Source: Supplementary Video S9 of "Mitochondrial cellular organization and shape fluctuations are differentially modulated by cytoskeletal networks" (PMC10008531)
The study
The authors image mitochondria and microtubules in living, immortalised Xenopus laevis melanocytes (large, thin, adherent pigment cells), perturb microtubules, F-actin or vimentin filaments one at a time, and measure how mitochondria are arranged, shaped and moving.

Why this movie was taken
It is an example from the part on the movement of individual mitochondria. Green is EGFP-XTP, a Xenopus tau-like protein that labels microtubules; red is MitoTracker Deep Red FM, which labels mitochondria. No drug or vimentin mutant is mentioned for this movie, so it is probably an untreated cell, but this is not stated. Single panel, confocal time-lapse of a small region of one cell, about 14 µm wide (0.055 µm per pixel), 0.60 frames/s (about 1.7 s apart), about 50 frames, so roughly 80 s. No clock is printed. Scale bar 2 µm. A yellow arrow, drawn by the authors, points out a mitochondrion of interest.

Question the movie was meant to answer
How does the indicated mitochondrion behave over this period, in position and shape, compared with the other mitochondria and the microtubules around it?

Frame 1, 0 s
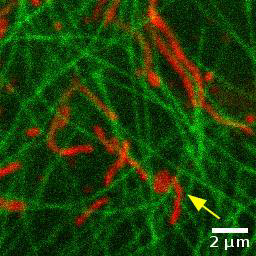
In this thin melanocyte, mitochondria lie within a mesh of microtubules that serve both as tracks and as mechanical surroundings. In animal cells generally, kinesin-1 carries mitochondria toward microtubule plus ends and dynein toward minus ends, through adaptors such as Miro and TRAK. Anchoring to actin or vimentin can oppose this, and opposing motors or microtubules that themselves bend and slide can also push or buckle an organelle. The movie asks which of these behaviours one mitochondrion shows over about 80 s, measured against its neighbours.

At the start, EGFP-XTP shows microtubules crossing in many directions, with some gathered into denser tracts. MitoTracker shows separate mitochondria rather than one fused network: short rods, small round bodies, a hooked tubule and long parallel tubules that follow a microtubule tract, which suggests that the tracts help set mitochondrial orientation. The arrowed mitochondrion is a gently curved rod about 2.8 µm long, its upper end touching or nearly touching a swollen, round one about 1 µm across. Whether the two are joined cannot be resolved here. No bright tract runs along the rod's whole length, though fainter microtubules pass nearby, so its track, if it has one, is not yet clear. A single frame cannot show motion, so its curvature may reflect either force or rest.

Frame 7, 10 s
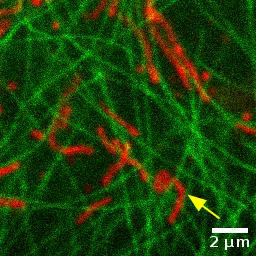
The arrowed mitochondrion is bending rather than travelling: its two ends hardly shift while its middle bows outward, mostly after about 5 s, turning a gentle curve into a bend near the round neighbour. That fits compression between a held end and a pushed end, or a sideways push from a nearby filament; these frames cannot separate the two.

Its neighbours show ordinary transport. The oblique arm of the hooked tubule parts from the rest by about 5 s and slides roughly 1.5 µm along a microtubule tract at about 0.15 µm/s, probably motor-driven. The long tubule's outer segment also separates, within the first 2 s, and moves away along its microtubule at a similar speed. Either break could be fission or two abutting mitochondria pulled apart, so the hooked tubule may not have been a single organelle. Most other mitochondria stay nearly put, while some microtubules shift sideways, so the tracks themselves are moving too.

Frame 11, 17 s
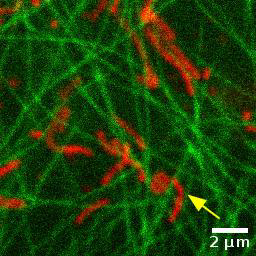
The arrowed mitochondrion neither travels nor springs back: its ends stay nearly in place and its middle stays bowed outward by about 0.4 µm, as at 10 s, with the bend still strongest near the round neighbour. A bow that holds its depth for several seconds suggests that whatever deformed the rod is still there, either a sustained load or end attachments that keep it bent, rather than a brief push followed by relaxation.

The long tubules remodel more. The outer one, which shed a segment earlier, pulls its tip back about 1.4 µm, mostly by 15 s, and thickens further back, as if compacting or folding. The shed segment keeps moving the opposite way, so opposing motors probably pulled them apart; the delay of several seconds argues against simple elastic recoil. Its partner advances about 0.3 µm, apparently onto a crossing microtubule, so even adjacent mitochondria move independently. The third tubule's shaft thins as its already swollen end broadens, suggesting redistribution of its contents.

The separated oblique rod slides on another 0.7–1 µm, fastest at first, slowing as it nears a crossing microtubule, a possible obstacle.

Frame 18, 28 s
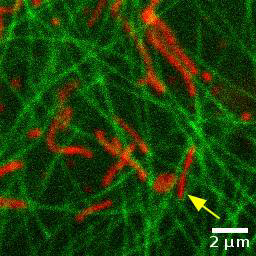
The arrowed mitochondrion stops merely bending and is hauled away, probably by motors that have engaged a microtubule. Its arc holds, smoothing slightly by 20 s; at 22–23 s the bend sharpens into a corner, and the corner becomes a new tip pointing up the faint oblique microtubule that leads to the denser tract. The pull therefore seems to act partway along the rod, not at an end. The old end stays behind as a side arm on the round neighbour. By 25 s the rod is straight and thinned, and by 28 s it is about 10% longer than at 17 s, both consistent with tension. Its tip advances about 1.5 µm in 5 s (roughly 0.3 µm/s) and its rear follows about 1 µm. In other cells, tension from motors or moving organelles can draw thin tubules out of a mitochondrial body (PMC10998583).

The side arm shrinks into a short bridge and the round mitochondrion is drawn out toward the departing rod; at 28 s no clear gap separates them. The two are probably linked mechanically, though this does not prove a shared membrane.

Meanwhile, the third tubule's bulb extends into a forked end, whereas most other mitochondria barely move.

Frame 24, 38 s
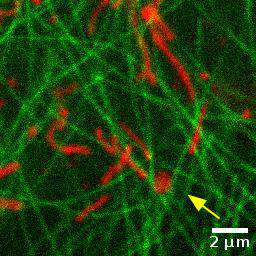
The arrowed mitochondrion parts from the round neighbour at about 30–32 s and then travels as a free, straight rod, in bursts. From 28 to 33 s it creeps only about 0.4 µm, its tip halting about 0.7 µm short of the brightest microtubule crossing, where its oblique track converges with the tract's lower branches. It then runs about 2 µm by 38 s, at roughly 0.5–0.7 µm/s in the last interval, and passes through the crossing instead of turning onto the tract. A stall followed by a run suggests release from the neighbour, motors overcoming an obstacle or winning a tug-of-war; binding to a new microtubule is also possible. Tip and rear cover similar distances, so the organelle is translocating, not stretching.

The round mitochondrion stays behind and rounds up by about 32 s, as expected once a tether no longer pulls on it.

The outer long tubule withdraws another 2.3 µm or so, steadily between 30 and 37 s at about 0.35 µm/s, while its partner edges forward. The third tubule's forked end pulls back slightly, and most other mitochondria move little, so this long run reflects local forces, not general drift.

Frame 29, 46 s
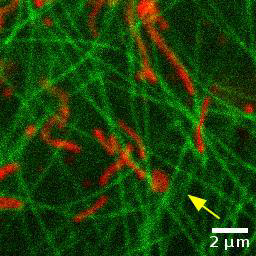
The arrowed mitochondrion reverses: its run continues until about 42 s, carrying the tip roughly 1 µm further, then pauses and by 46 s backs up about half a micrometre. Its rear, which had pointed down the oblique microtubule it climbed, swings across the dense crossing and backs down a different, steeper microtubule, leaving a slight bend at the crossing. Opposing motors on a second track probably captured the rear and won the tug-of-war. A microtubule shifting sideways could contribute, but it does not easily explain both ends retreating together. The tip met or nearly met a faint small mitochondrion before the reversal, so an obstacle may have helped; the two separate again, with no sign of stable fusion.

A small round mitochondrion nearby moves much faster, covering about 2.5 µm in 3–4 s to reach the outer long tubule's end, which then withdraws with a knob at its tip. A short rod joins the hooked tubule end to end, but contact alone does not show fusion. The former round neighbour stays put.

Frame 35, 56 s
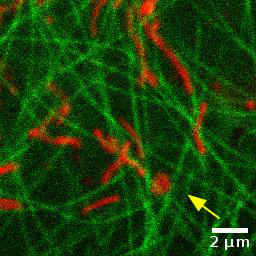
The arrowed mitochondrion's reversal has stalled, and the rod is now bending at the dense microtubule crossing. Its leading tip falls back another 0.3 µm, mostly by 50 s, while its rear stays near its earlier place on the far side, so the bend at the crossing deepens. At 55 s the rear briefly reaches about 0.4 µm further, angled toward the oblique tract, then returns by 56 s. Compression between a retreating tip and a held or obstructed rear would bend the rod, as would sideways pressure from the crossing microtubules; the quick out-and-back suggests a pull that did not hold. It is therefore neither free-running nor settled.

An oblique rod below the branched cluster slides about 0.6 µm lengthwise, mostly after 50 s, and turns, perhaps steered by nearby microtubules. The hooked tubule meets a small round mitochondrion by about 50 s, and its bend becomes drawn out to a point there. This suggests mechanical linkage, but not necessarily fusion.

The outer long tubule has shrunk to a knob beside the bright body, and by 50–53 s the knob sits on the partner tubule's upper end. The partner parts from the bright body by about 52–53 s, through fission or separation of abutting organelles. Elsewhere, including the former round neighbour, little moves.

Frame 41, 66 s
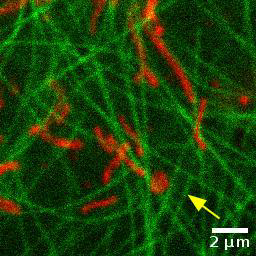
The arrowed mitochondrion stays caught in a tug-of-war at the microtubule crossing, and its reversal gives way to a short forward move. It barely shifts until 60 s. By 63 s it has slid back about 0.5 µm, with its rear angling out along the dense oblique tract, and by 65 s it has jumped forward about the same distance, at 0.3 µm/s or more. Both ends shift together in each direction, so this is mainly translocation. Rapid switching between opposing motors would explain it, though elastic pull from bent microtubules could also drive the quick return. The rod's bow at the crossing deepens during the backward slide and returns to its earlier depth after the forward jump, so bending follows the movement; net progress is only about 0.2 µm at the tip.

The partner long tubule straightens and advances about 0.5 µm along its microtubule, closing on the arrowed mitochondrion's tip. The knob on its upper end rounds off by 65 s into a nearly separate body, and the bright body the partner left extends down toward the knob by 66 s. These bodies may be exchanging partners, but contact cannot be told from fusion or fission here. The round former neighbour stays put.

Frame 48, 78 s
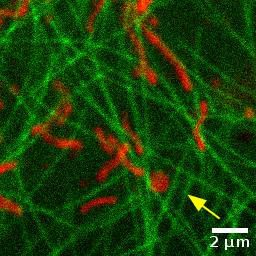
The arrowed mitochondrion is stalled and buckling, still caught at the microtubule crossing. Both its ends stay within about 0.3 µm of their 66 s positions, but by 73–75 s its leading half has gained a second, opposite bend that persists to 78 s, making a shallow S. The distance between its ends shortens by about 0.25 µm by 75 s and mostly recovers by 78 s. That fits compression between a tip pushed back and a rear held at the crossing, as balanced opposing motors could produce. Sideways-shifting microtubules could also impose the shape.

The partner long tubule withdraws its end about 0.7 µm, partly by 68–70 s, opening a gap from the arrowed mitochondrion's tip, so their approach led to no lasting contact. It bows sideways around 73–76 s, then straightens as it retreats further, while the bright body and knob at its upper end shift away. A small round mitochondrion drifts about 0.8 µm. The former round neighbour stays put, so the arrowed mitochondrion's overall path of several micrometres reflects local, intermittent forces, with shape changes whenever it is obstructed.

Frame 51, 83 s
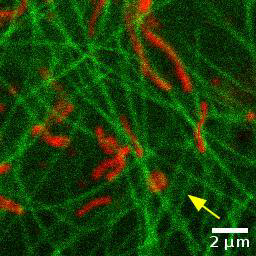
The arrowed mitochondrion remains stalled at the microtubule crossing, its ends shifting less than about 0.2 µm, while its S relaxes into a shallower curve. The deformation is thus partly reversible, as expected if the load on the rod eases.

The main action is now elsewhere. The branched cluster's lower arm, whose tip lay along the dense tract beside the round mitochondrion, comes off it in two steps: by 80 s the arm kinks and its tip has drawn back about 0.6 µm from the tract, and by 81 s it swings away another 1.2 µm, curling toward the neighbouring arm by 83 s. Loss of a microtubule attachment followed by elastic recoil could explain this, but motion that continues over at least two intervals also fits a motor or moving filament dragging the arm the other way.

The third tubule's forked end straightens into one tapering tip and advances about 1 µm, mostly after 81 s, probably drawn out along a microtubule. The partner tubule bows while its tip barely moves, suggesting compression or a sideways push. The hooked tubule's lower arm shortens by about 0.7 µm and thickens.

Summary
In this cell, mitochondria lie in a mesh of microtubules that probably serve as tracks, obstacles and moving mechanical surroundings, with opposing motors the likely main source of force. The arrowed mitochondrion bent in place beside a swollen round neighbour (mostly 5–10 s), held that bend through 17 s, then was hauled away from its bend at 22–28 s, straightening and thinning while drawing the neighbour out. The two separated at about 30–32 s, while the rod stalled just short of a dense microtubule crossing; it ran through from 33 s until about 42 s, then reversed as its rear took a different microtubule. From 46 s it shuttled, stalled and buckled there, forming a shallow S at 73–78 s that partly relaxed by 83 s. Meanwhile the outer long tubule split by about 2 s and withdrew in steps to a knob that ended on its partner by 50–53 s, the hooked tubule lost an arm that slid along a tract, and a branched cluster's lower arm came off a tract at 80–81 s. Many other mitochondria, including the round one, barely moved.

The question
The movie answers the descriptive question clearly. The indicated mitochondrion moves about 4 µm net, in one main episode between pauses (compare 17, 46 and 83 s), keeping a length of roughly 2.7–3.1 µm, longest while leaving its neighbour. It changes from curved (0–17 s) to straight while transported (28–38 s), then bent at the crossing (66 s). Its round neighbour stays within a few tenths of a micrometre, so cell drift cannot explain the run, although a few other mitochondria also slide or retract by micrometres. The cause is answered only partly: its path follows visible microtubules in places, but motors, microtubule polarity, actin and vimentin are unlabelled, and microtubules also shift sideways. In this cell type, rod-like mitochondria tend to shorten on retrograde but not anterograde runs (PMC6013701); here the length changes coincide with tethering and bending, so they do not reveal direction. Bending alone is not proof of microtubule force either: in the study's nocodazole movie (one cell), curved mitochondria persist with few microtubules left.

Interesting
First, the round mitochondrion was drawn out as the rod left (25–30 s), then rounded up by about 32 s, once a gap opened. A mechanical link is likely; shared membrane or matrix is uncertain. In other cells, tension can draw out a mitochondrial tubule that then divides with Drp1 (PMC10998583). Matrix photoactivation and an outer-membrane marker would test continuity, and Drp1 inhibition whether fission releases the rod.

Second, the rod paused before the crossing, passed through, then reversed and buckled there. Crossings may act as switch points where opposing motors compete, but the first pause also overlaps with release from the neighbour; I am moderately confident at best, from one organelle. Tracking many mitochondria with EB-protein comets to give polarity, and acutely inhibiting kinesin-1 or dynein, would test this.

Third, the branched cluster's arm drew back about 0.6 µm and kinked by 80 s, then swung about 1.2 µm by the next frame. This may be elastic recoil after a microtubule attachment failed, but two successive steps also fit active pulling, and my confidence is low because 1.7 s sampling misses the motion. Imaging at 20 frames/s or faster, with laser cutting of the nearby tract, could separate recoil from motor pulling.

